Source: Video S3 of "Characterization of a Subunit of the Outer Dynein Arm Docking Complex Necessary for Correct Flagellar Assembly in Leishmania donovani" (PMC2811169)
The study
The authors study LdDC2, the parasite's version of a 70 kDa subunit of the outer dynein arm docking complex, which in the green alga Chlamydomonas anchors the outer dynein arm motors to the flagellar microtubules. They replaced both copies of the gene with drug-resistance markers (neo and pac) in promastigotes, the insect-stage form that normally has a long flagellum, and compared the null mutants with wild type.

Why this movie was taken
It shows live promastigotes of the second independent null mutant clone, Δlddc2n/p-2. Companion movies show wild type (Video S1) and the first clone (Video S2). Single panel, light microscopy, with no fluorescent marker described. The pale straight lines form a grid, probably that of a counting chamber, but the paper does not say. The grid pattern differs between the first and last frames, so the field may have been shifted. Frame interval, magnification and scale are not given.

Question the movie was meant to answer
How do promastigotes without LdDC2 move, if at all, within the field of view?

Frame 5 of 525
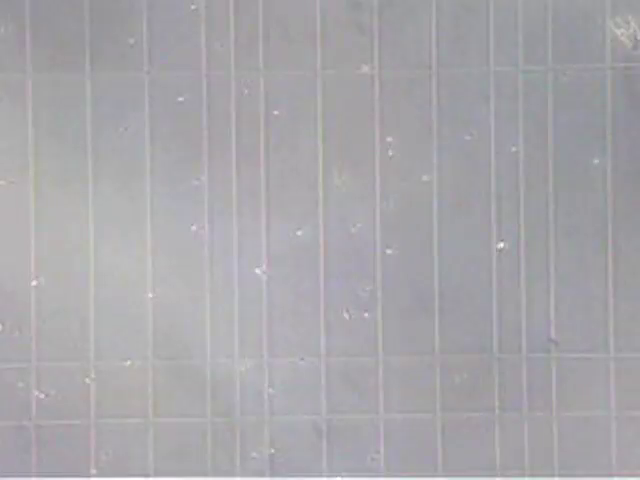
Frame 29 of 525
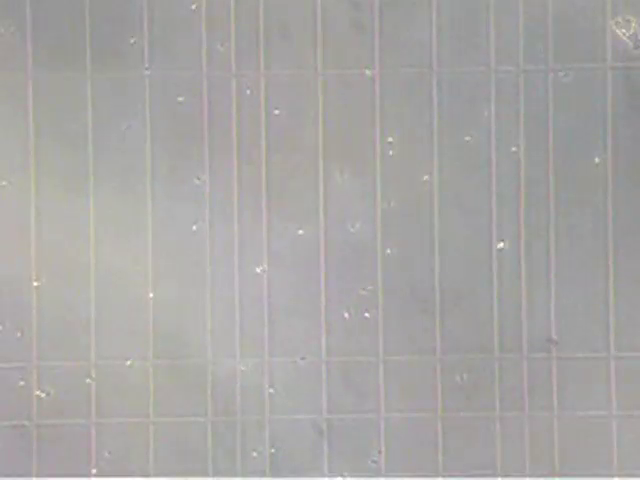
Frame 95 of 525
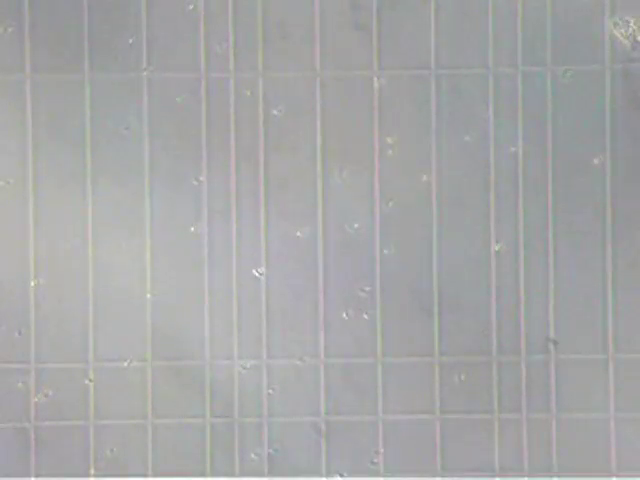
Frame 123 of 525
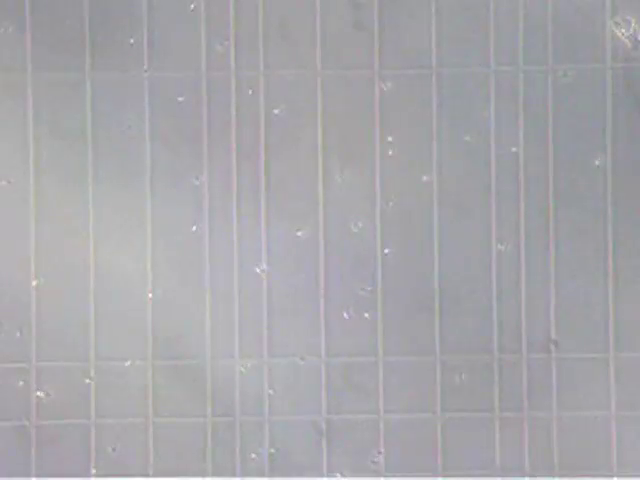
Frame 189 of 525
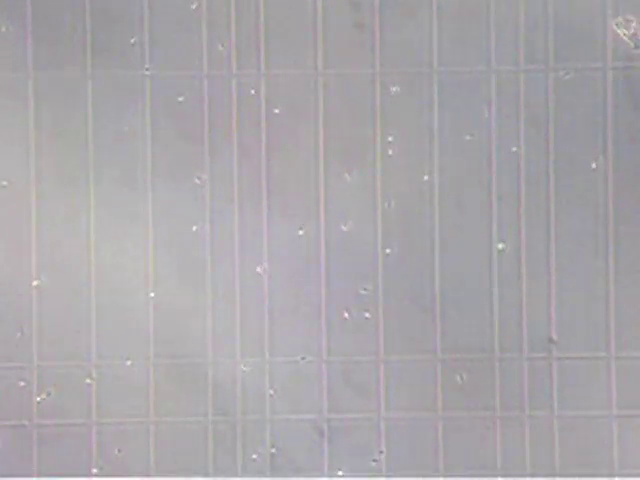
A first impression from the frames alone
One mutant rocks like a metronome for the whole first field without travelling. Frames: the small cell swings by about half to one apparent width every six to seven frames, returns to nearly the same spot each time, and keeps this up until the field moves, while its neighbours hold still. Inference: a regular rhythm this long is not Brownian, so a flagellum that still bends is the likeliest cause. Established: inner arm dyneins can bend an axoneme that lacks outer arms. The unusual part is the stability of the rhythm in a population that is otherwise almost still. The apparent period could be an alias of a faster beat.

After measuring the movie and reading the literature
A mutant parasite circles steadily on one spot
One Leishmania cell lacking a protein that anchors flagellar motors went round a tiny ellipse, always the same way on screen, about every 6.7 video frames for 376 frames without travelling; it was the only one of 14 mutant cells tested that clearly circled, although about a dozen cells of that mutant line showed some rhythm.

Untestable here: the frame rate, a resolved flagellum, and held wild-type cells at high speed. The cause and true rate are therefore inferred. One test went against a wider claim: the circling seen in the chosen cell was not established in any of 13 other mutant cells.

The chosen parasite does move in rhythm. At x 595, y 162, tracked against the grid for frames 5-380, it makes about 54-57 cycles at a median 6.7 frames, varying about 10%, and ends within 0.4 px of its start. The kymograph shows the zigzag plainly. The grid and whole-frame changes carry no such peak, and other cells have other periods, which excludes camera or compression cycling.

Two parts of the first description change. First, this is not simple rocking. Vertical and horizontal positions differ by about a quarter cycle, and the cell traverses an ellipse one way. The result held in 12 of 12 tracking variants and 5 of 5 separate windows, and none of 1000 randomised traces matched it. Most other rhythmic mutant cells swing along a line. Second, the population is not otherwise still. Rhythmic motion under 10 frames appears at 5 of 30 sites in the first field and 8 of 25 in the second. One cell is seen in both, with periods of 2.96 and 2.74 frames before and after the stage move. So a persistent rhythm is not unique to the target, which is only the cleanest example. Clone 1 has one clear case among 14 sites in its later frames. Wild type has one marginal case among 41, mostly transient, sites; that is a weak contrast.

The likeliest cause is a short flagellum that still beats but cannot carry the cell away. It fits clone 2's mostly 1-4 um flagella and the missing outer arms, but no flagellum is visible and the hold is not shown. The displayed rate may be an alias of a faster beat, because wild-type Leishmania beats at 20-25 Hz; the apparent sense would then be unreliable. A tilting body whose bright spot changes could also mimic a loop.

The source paper, the nearest known report, already says mutants wiggle in place without travelling. Later L. mexicana work shows that outer-arm and docking mutants still beat, with altered beat types, and that asymmetric beats rotate cells. The biology is largely expected. What remains new is a measured rhythm in several clone 2 cells and a one-way ellipse in one.

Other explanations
1) Camera, compression or stage cycle: no such peak in grid or global differences; other cells have other periods: about 2%. 2) Brownian motion: rejected by spectral and circulation surrogates: under 1%. 3) Alias of a faster beat: cannot be tested without frame rate; wild-type Leishmania beats at about 20-25 Hz. Displayed sense may then be false: about 25-30%. Does not change the active origin. 4) Rocking that looks like a loop because the bright spot changes with tilt: the loop survives 12 tracking variants, but all follow the same bright spot, so this remains about 20%. 5) Push by a neighbour: none seen close by in the frames viewed: about 4%. 6) Outer-arm loss itself makes the rhythm unusually stable: untested; needs held wild-type cells at high speed. Rivals 3 and 4 may overlap with the main explanation.

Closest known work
Nearest: PMC2811169 itself (opened): same mutant clone, 'wiggle in place'. Left as new: a measured rhythm, and a one-way ellipse in one cell. PMC12637542 (opened, passages; preprint): L. mexicana outer-arm deletions; outer arms needed for symmetric tip-to-base beats, base-to-tip beats still occur but rotate cells more slowly (16 and 19 versus 45 deg/s). Same: beating persists without outer arms. Differs: species, beat resolved, rotation after drug-induced switching. PMC6615630 (opened, passages): dDC2 deletion can perform a ciliary but not a flagellar beat and is uncoordinated. PMC7595685 (opened, passages): asymmetric beat rotates the cell with fixed polarisation. PMC6737910 (opened, passages): 20-25 Hz beat, beat plane oscillates particularly in short flagella, helical swimming. PMC11971395 (opened, passages): docking-complex proteins and beat control. PMC5680276 (abstract in search result only): tethered sperm rotate about the tether.

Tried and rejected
Against my first reading: the orbit does not generalise. Cell (252,197) circulates with opposite displayed sense (p 0.041), (350,239) likewise opposite but p 0.053, (276,110) p 0.012 with a tiny index 0.11, (527,96) p 0.047 in one half of its movie and 0.96 in the other; none survives correction, and the rest are p 0.17 or above. Thus common handedness is not supported; periods near 3 frames may also alias in sign. First spectral survey had a mask error, replaced by a check. Wide-window centroid, and the angles in a check, were contaminated by the grid line; replaced by local-peak tracking. Sites near 10.6 frames in a check sit in the lowest allowed bin and were dropped. In the a check survey, ten or so moving wild-type sites score as high as mutants at 11-14 frames: these are passing swimmers, so that score alone does not identify rhythm. Wild-type swimmer wobble returned 16.0 for all 12 tracks, the band edge: not a measurement. (565,73), the other right-edge cell, is irregular. Target leaves the field at the stage move. Cannot be run here: frame rate, resolved flagellum, held wild-type cells.

